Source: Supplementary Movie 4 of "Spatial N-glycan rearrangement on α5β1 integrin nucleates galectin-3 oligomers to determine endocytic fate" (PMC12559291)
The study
The authors ask how the shape of a cell adhesion receptor, α5β1 integrin (bent-closed inactive or extended ligand-bound active), and the sugar-binding protein galectin-3 relate to how the receptor is taken into cells. They use antibodies specific for each shape.

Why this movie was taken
It follows the active form beside a clathrin-pathway marker in an otherwise unperturbed cell; a companion movie uses mAb13, the antibody for the inactive form. A human RPE-1 cell, genome-edited so that the clathrin adaptor AP2 carries a green tag (green), was dipped for 2 min at room temperature in Cy3-labelled 9EG7 antibody (active β1 integrin; apparently the red signal, though the label does not say so), washed and filmed at 27 °C by lattice light sheet microscopy. It is one 3D-rendered view; each volume has 60 planes, taken in 1.56 s. Overlaid spheres mark detections: red, AP2-negative; yellow, AP2-positive. White lines are track paths. The printed clock runs from 0:00:00 to 0:02:02. Scale bar 5 µm.

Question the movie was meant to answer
Do 9EG7 antibody spots coincide with AP2 as they move and are taken up, and if so, how often?

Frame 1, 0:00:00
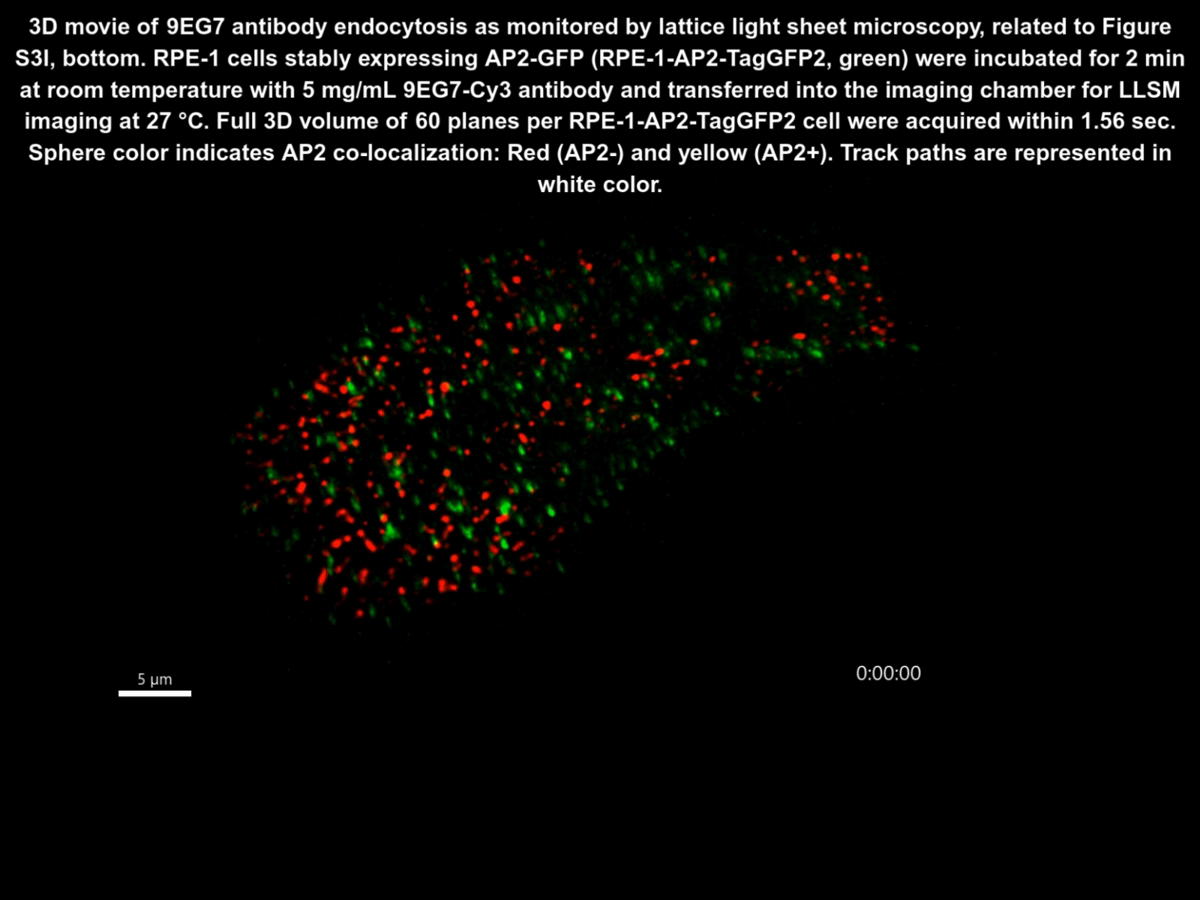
This RPE-1 cell carries α5β1 integrin, the fibronectin receptor that links matrix to the actin cytoskeleton and is continually internalised and recycled. In its extended, ligand-bound form the β1 chain exposes the site recognised by 9EG7, so the Cy3 spots presumably report active β1 integrin bound by antibody. AP2 binds cargo and PIP2 at the plasma membrane and recruits clathrin. In other cells, its puncta typically last from tens of seconds to a couple of minutes, then AP2 is lost as the vesicle pinches off and uncoats. Integrin can also enter without clathrin, including through galectin-3-dependent carriers. The test is whether active integrin joins AP2 sites as it moves and enters.

At the start, active integrin and AP2 occupy largely separate sites. Both are scattered in puncta across the cell, with 9EG7 dense toward the broad end and another group at the narrow end; only a few spots overlap or abut AP2. Some 9EG7 structures near the broad margin are short and elongated, perhaps small adhesions, clusters or tubular carriers. Uptake may have begun during labelling, so an AP2-free spot could be surface integrin, a clathrin-independent carrier or an already uncoated vesicle. One time point cannot separate these, and no tracks are drawn yet.

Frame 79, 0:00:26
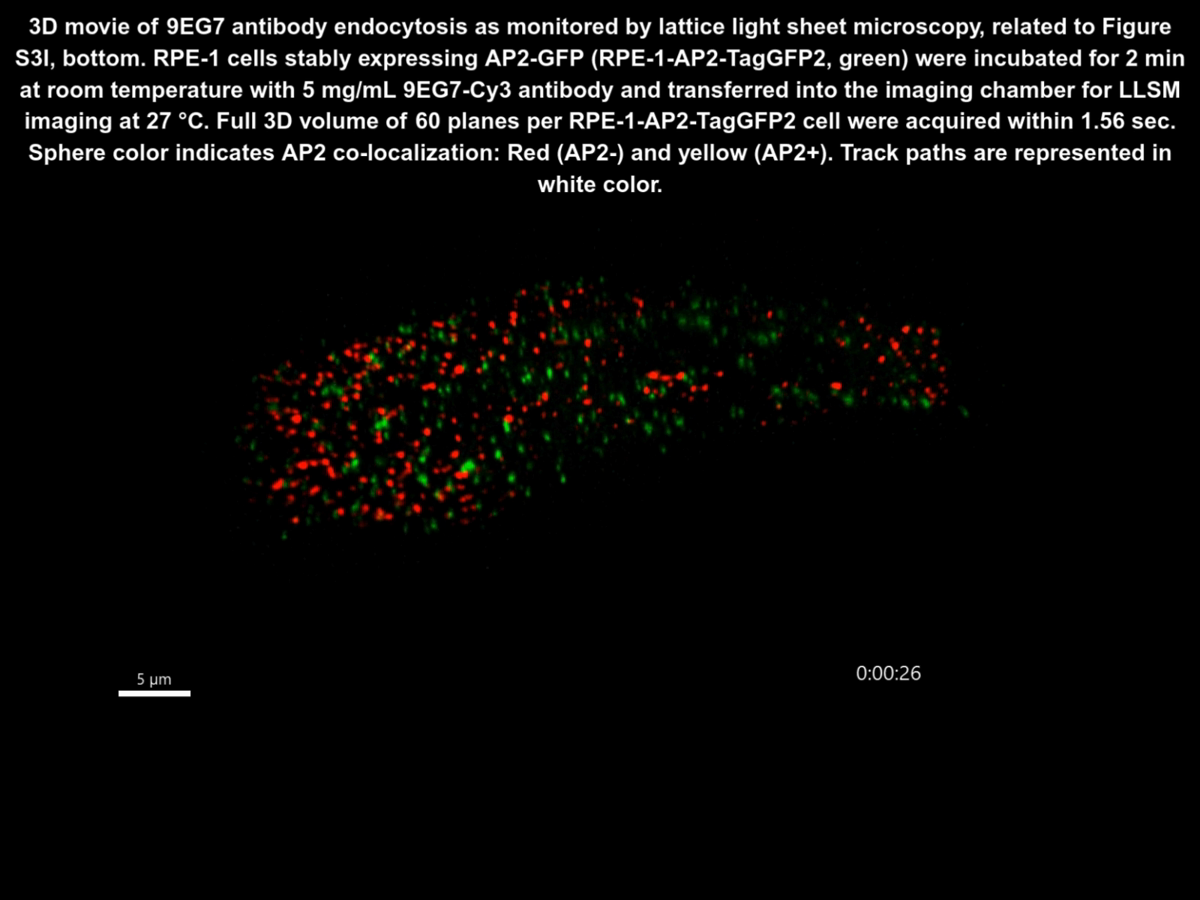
Active integrin is held in place while AP2 sites turn over around it. After these 26 s about nine in ten 9EG7 spots can still be found in the same place among their neighbours, but only just over half of the AP2 puncta can, and about 70% of the brighter ones. The cell's apparent flattening comes from the rendered view tilting, so it is not contraction or inward transport. Tilt can also lose some AP2 that lies at another depth, but AP2 declines as much in the thin broad end, so most of the difference is probably real turnover. It is what would be expected if pits live about a minute, as in other cells (PMC2731173).

Some structures do persist, including two bright AP2 patches in the broad end and the 9EG7 cluster between the broad end and the narrow end. That fits AP2 pits still assembling or longer-lived clathrin patches, and integrin held in clusters or small adhesions.

The points where the two markers overlap remain few, and there is no sign of 9EG7 gathering at AP2 sites. AP2 leaving a site elsewhere says nothing about integrin uptake, and no entry of integrin can be identified yet.

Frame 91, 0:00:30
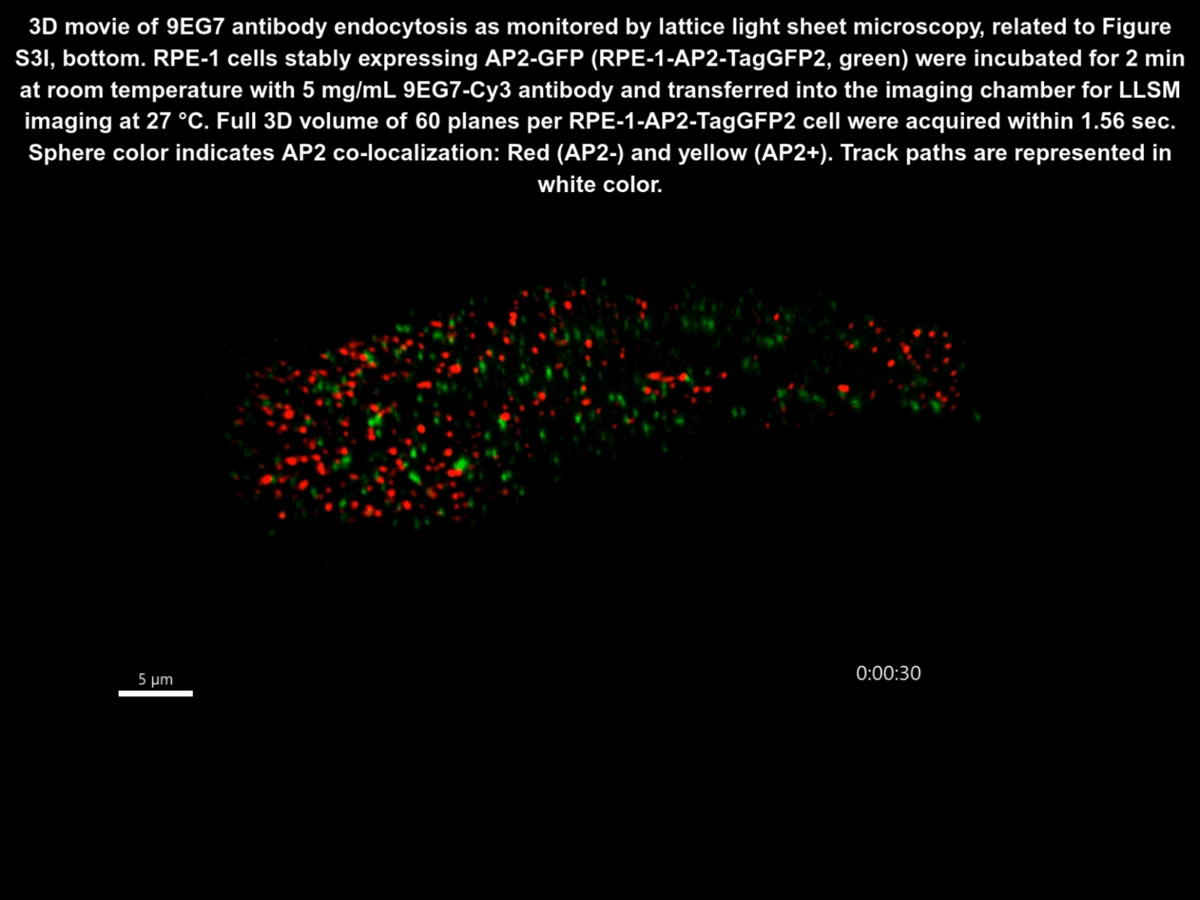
Active integrin and AP2 show no clear change in arrangement over these 4 s, only two or three volumes. The cell seems to lengthen at both ends, but the scale bar grows too as the view zooms in, so this is not spreading.

The 9EG7 spots that can be followed keep their places relative to their neighbours. In other cells, motor-driven vesicles on microtubules often travel around 1 µm/s, so a sustained run would be several micrometres here; none is evident. Most of these spots are therefore probably held at the surface or in slow-moving early carriers.

A few 9EG7 spots stay beside AP2, including one against each of the two bright patches in the broad end and another at a smaller AP2 spot nearer the middle. These pairings outlast the small change of view, so not all contacts are fleeting. They could be integrin entering a pit or simply a neighbouring cluster; neither merging nor AP2 loss is seen.

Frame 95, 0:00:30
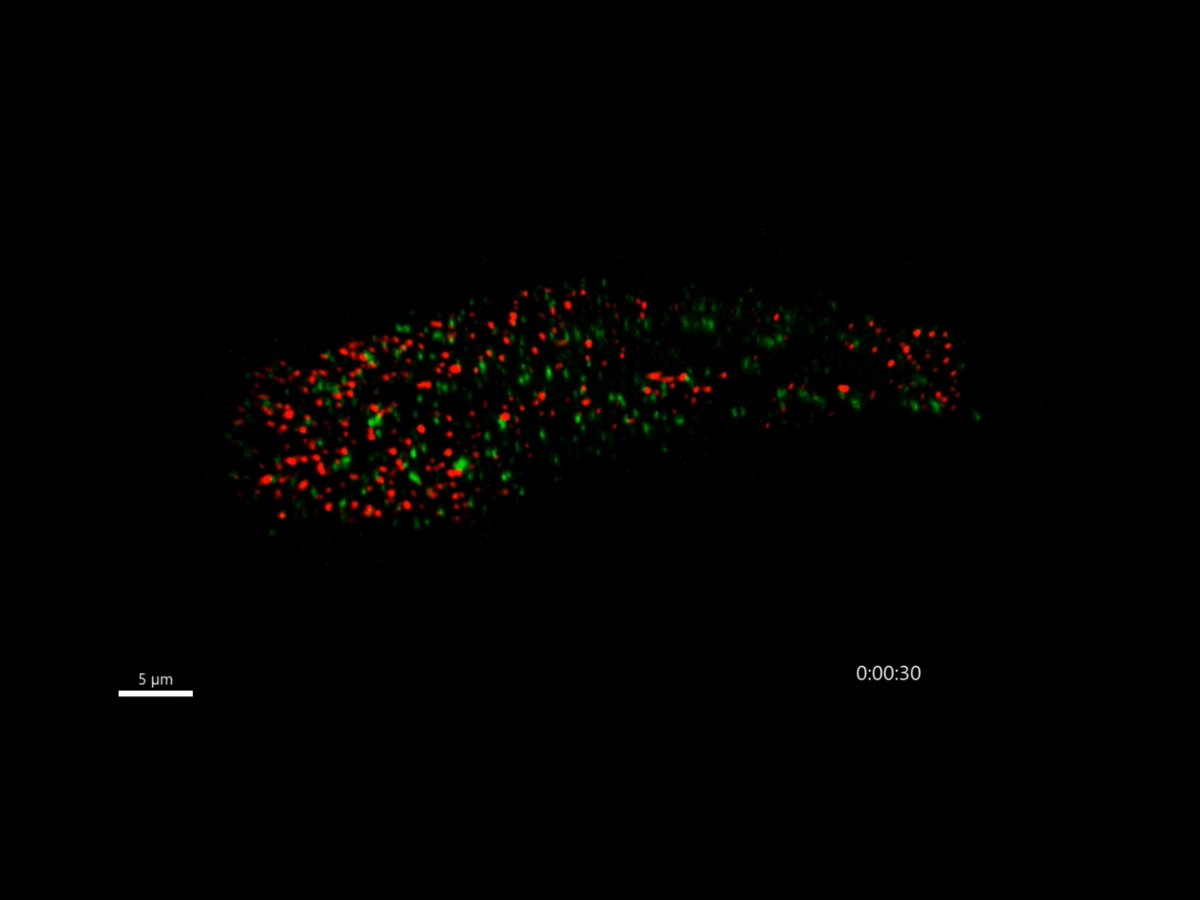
Active integrin and AP2 show no change here. The clock stays at 0:00:30 and the 9EG7 spots and AP2 puncta hold the same arrangement, so this is effectively the same moment in the cell. The unchanged pairings therefore add nothing to the evidence for stable contact between integrin and AP2, and the lack of movement says nothing more about whether the integrin is held at the surface or carried in vesicles.

The arrangement itself still shows most active integrin apart from AP2, with a minority of spots touching it. No sphere or track has yet been drawn to classify them, so how often 9EG7 truly coincides with AP2 remains open. Telling a pit that is loading integrin from a chance neighbour will need later volumes in which the two move together, or AP2 is lost while the integrin spot remains.

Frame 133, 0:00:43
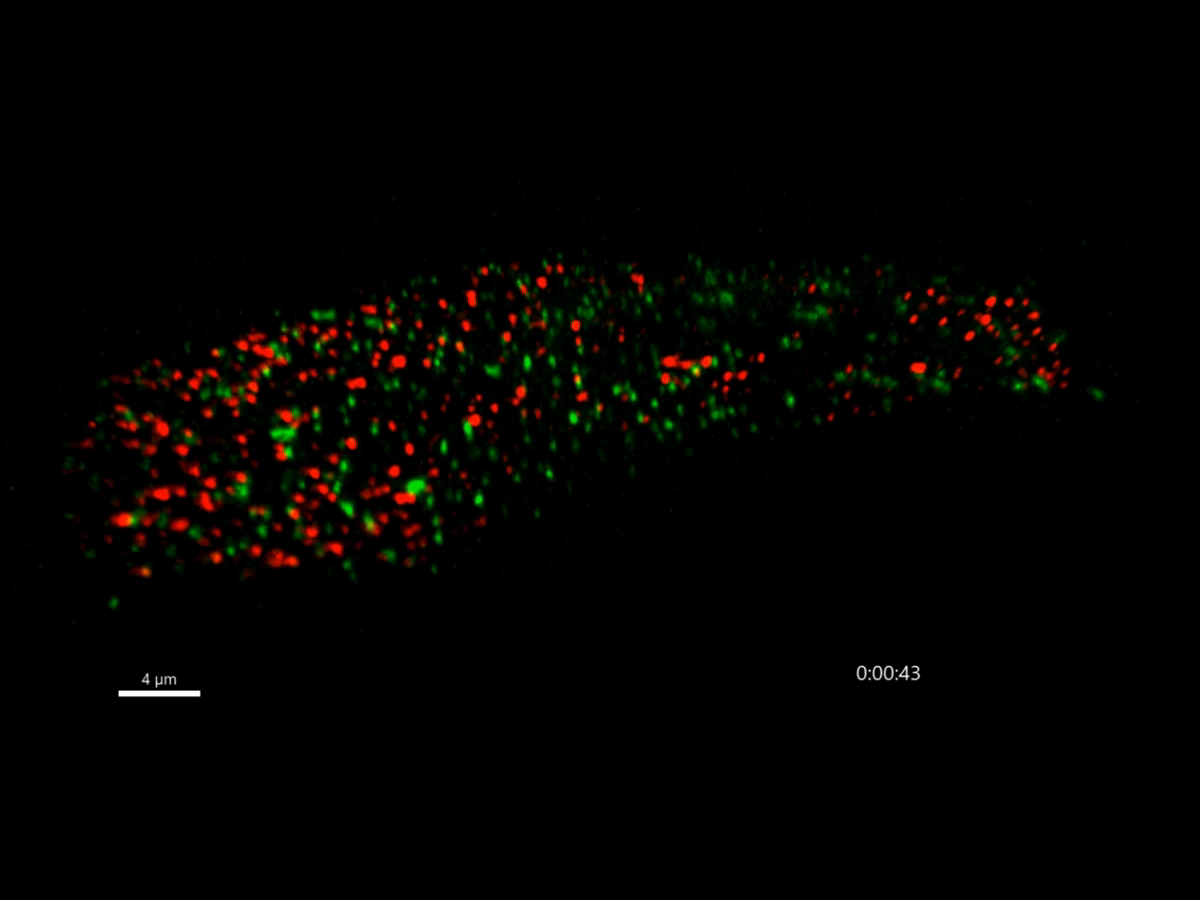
Active integrin stays in place through these 13 s, about eight volumes, while about a fifth of the AP2 puncta can no longer be found. Nearly all 9EG7 spots keep their positions relative to neighbours. The cell is still about 50 µm long once the enlarging view is allowed for, so it has not spread. A carrier running steadily along microtubules at 1 µm/s would have gone more than 10 µm, so most integrin is probably tethered at the surface, perhaps by fibronectin and actin, or sits in carriers not yet being transported.

Most of the AP2 lost is faint, whereas more than nine in ten brighter puncta remain, so small coats disperse or finish while larger ones continue. The two bright AP2 patches in the broad end have now persisted for 43 s, each still with 9EG7 beside it, and the smaller pairing nearer the middle also remains. That fits slow pits or clathrin plaques bordering integrin clusters, but side-by-side contact is not loading.

A small overlap spot now appears in the central 9EG7 cluster; it could be AP2 recruitment or a signal at another depth. Because integrin stays while AP2 comes and goes nearby, AP2 loss alone would not show uptake.

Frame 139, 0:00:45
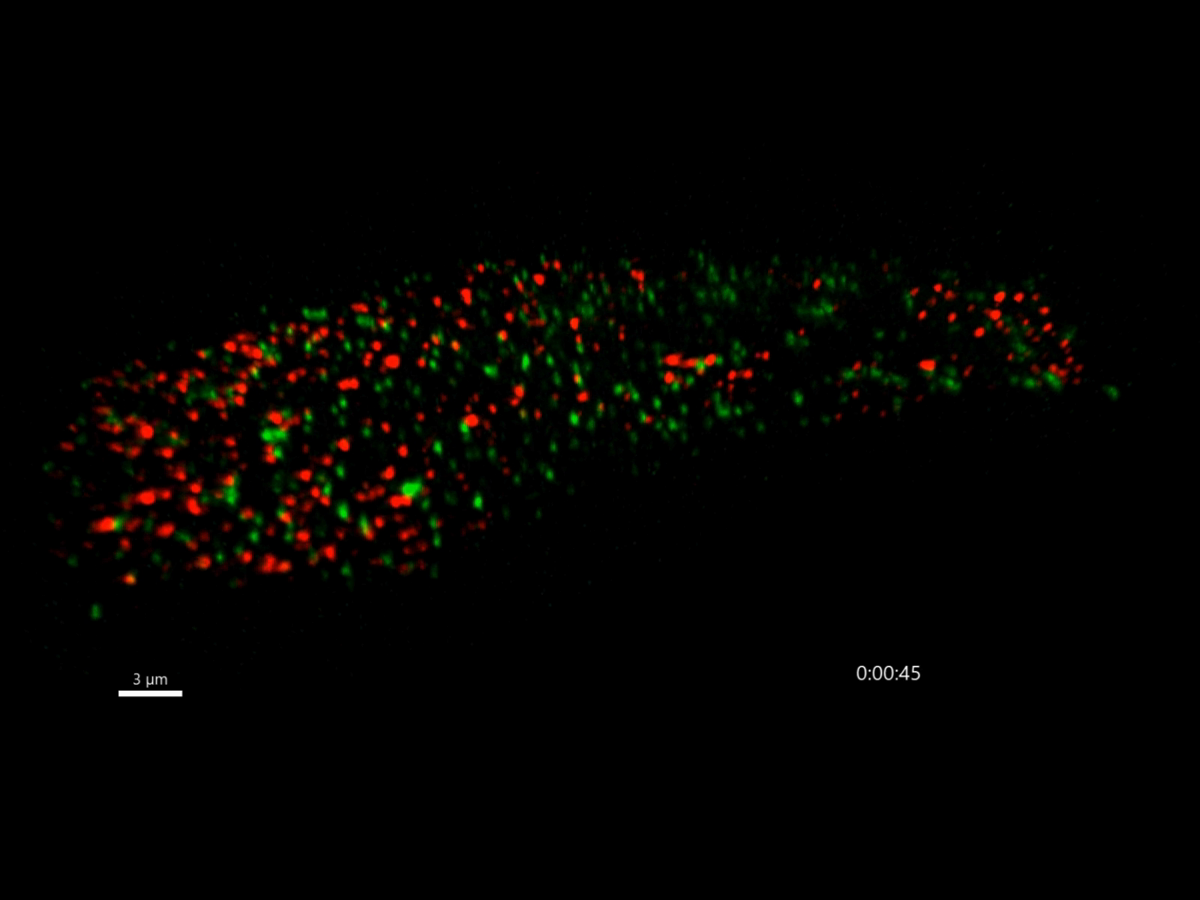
Active integrin and AP2 keep almost the same arrangement over these 2 s, about one volume; the slight outward spread of spots matches the enlarging view. Clathrin pits typically take tens of seconds to mature, so little assembly would be expected, although a vesicle's final loss of AP2 can take only seconds.

Several contacts in the broad end carry over, including 9EG7 beside both bright AP2 patches, a large 9EG7 spot flanked by AP2 near the outer margin, and a small spot of overlapping signal at the lower edge. Contacts look commoner than at the start, but the tilted view has brought the puncta closer together. About a fifth of the 9EG7 spots have an AP2 punctum within 0.4 µm in this view, no more than crowding alone would give. Active integrin is therefore not visibly concentrated at AP2 sites, though weak AP2 beneath bright 9EG7 could be missed and some true contacts may be hidden among the chance ones.

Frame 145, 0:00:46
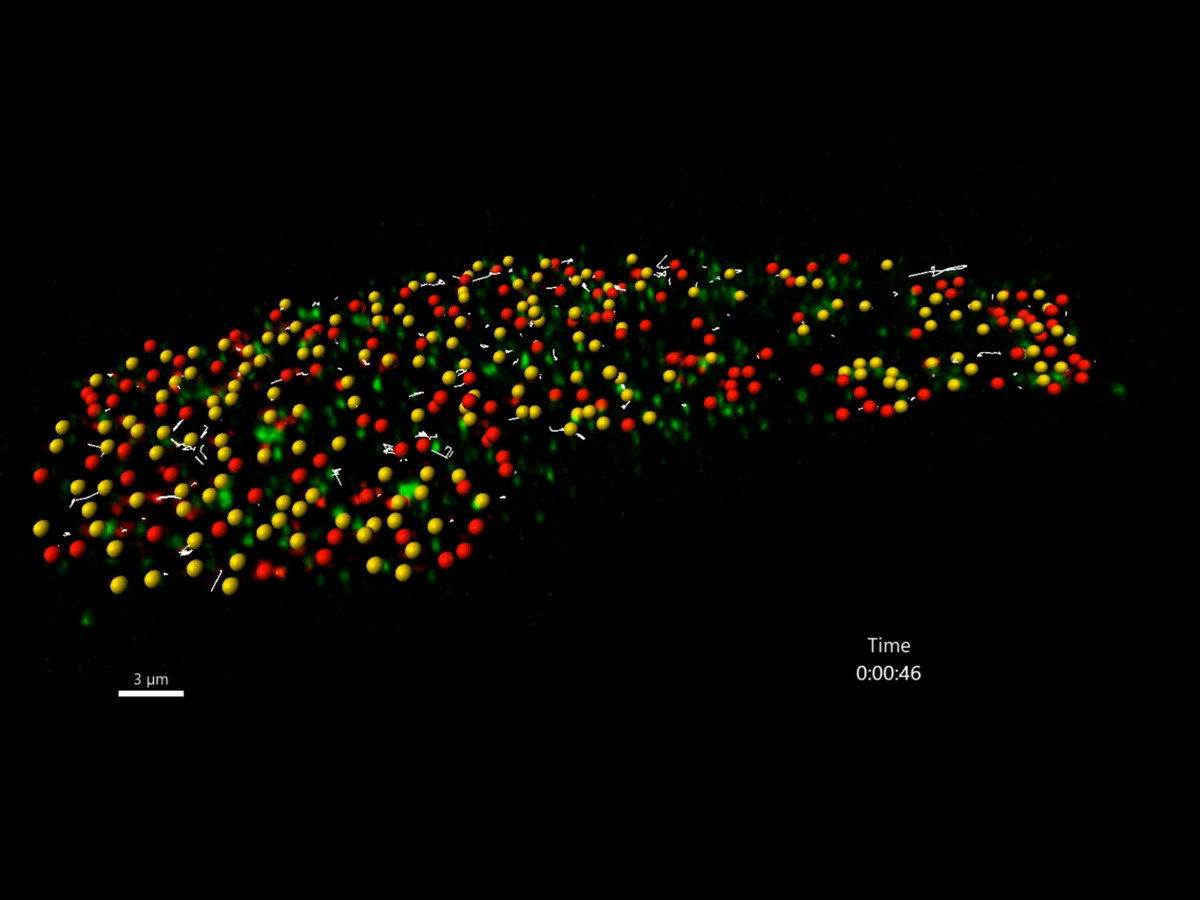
Active integrin is now sorted by the authors' detections: of roughly 315 spots, about 55% are classed AP2-positive, in the broad end and the narrow end alike. The cell itself did not change in this second; what is new is the analysis, and both bright AP2 patches remain, with AP2-positive integrin detections beside them.

This share is well above the close contact seen in the fluorescence just before, about a fifth of spots, which crowding alone could explain. The call therefore probably allows a looser distance, or counts a track as positive if it meets AP2 at any time, so in a field this crowded many positives may be chance neighbours. Even so, widespread association would fit active integrin sampling or entering clathrin-coated sites across the surface. The AP2-negative remainder could be surface integrin, clathrin-independent carriers or uncoated vesicles.

Most track paths are short and tangled, as expected for confined integrin. A few are straighter, one about 2.7 µm long near the narrow end, but it doubles back and carries no detection, so a linking error is as likely as transport. Uptake is still not shown.

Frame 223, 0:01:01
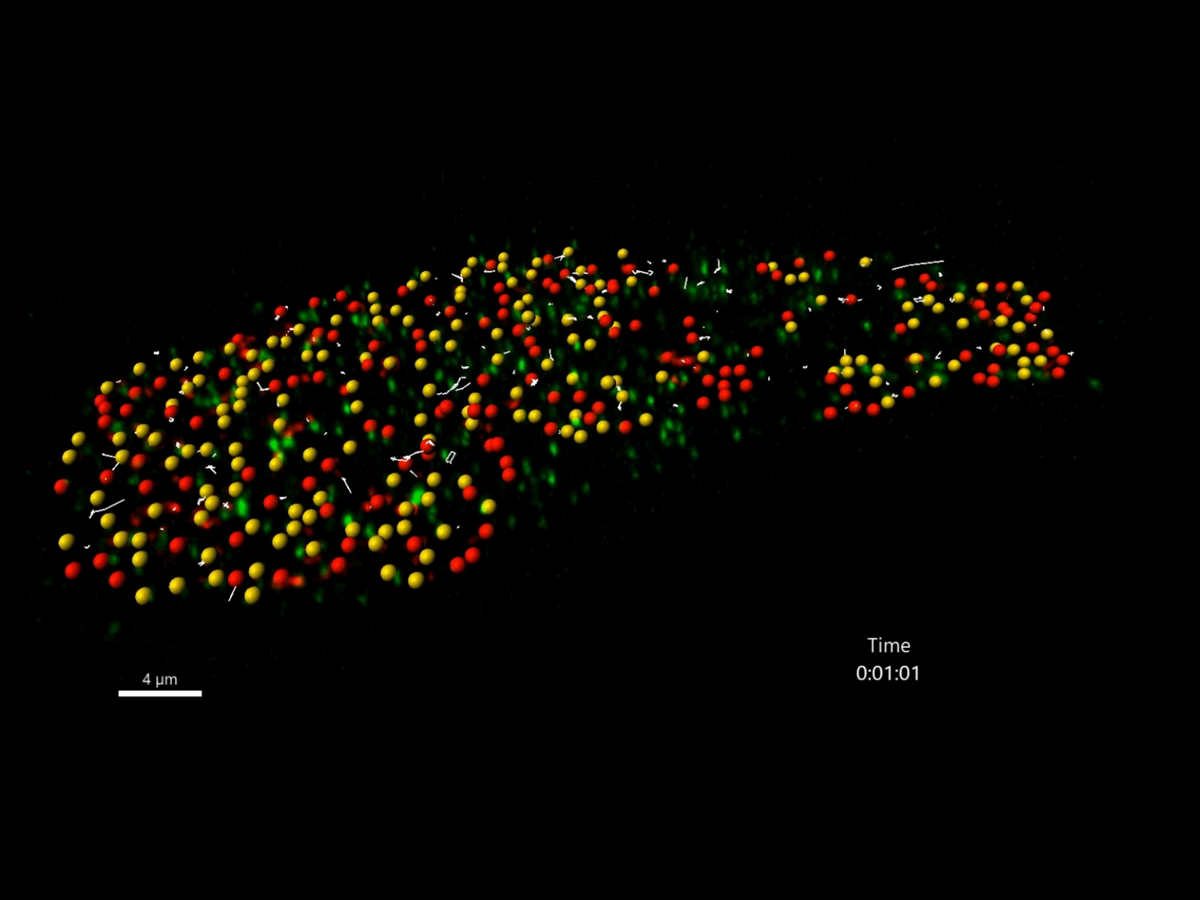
Active integrin is mostly held in place over these 15 s, about nine volumes, and 53–55% of its detections are classed AP2-positive throughout. Individual detections come and go steadily: about one in twelve disappears at each new volume and a similar number appears. Those that can be followed almost never change class. AP2 itself turned over faster than integrin in the first 45 s, so the constancy suggests that class was assigned to whole tracks. If so, it cannot show when AP2 arrives or leaves, and lasting pairing is not independent evidence of integrin in maturing pits or clathrin plaques.

Both bright AP2 patches have now lasted a minute. That is about the mean life of ordinary pits in other cells, where plaques last several minutes (PMC2731173), so it does not yet separate the two.

Movement remains local: most paths are short or kinked, and a few reach about 2 µm, including one beside AP2-negative integrin near a bright patch. The long path near the narrow end shortens without gaining any new reach, so it records an earlier movement or mislinking. No AP2 loss followed by inward movement can be identified.

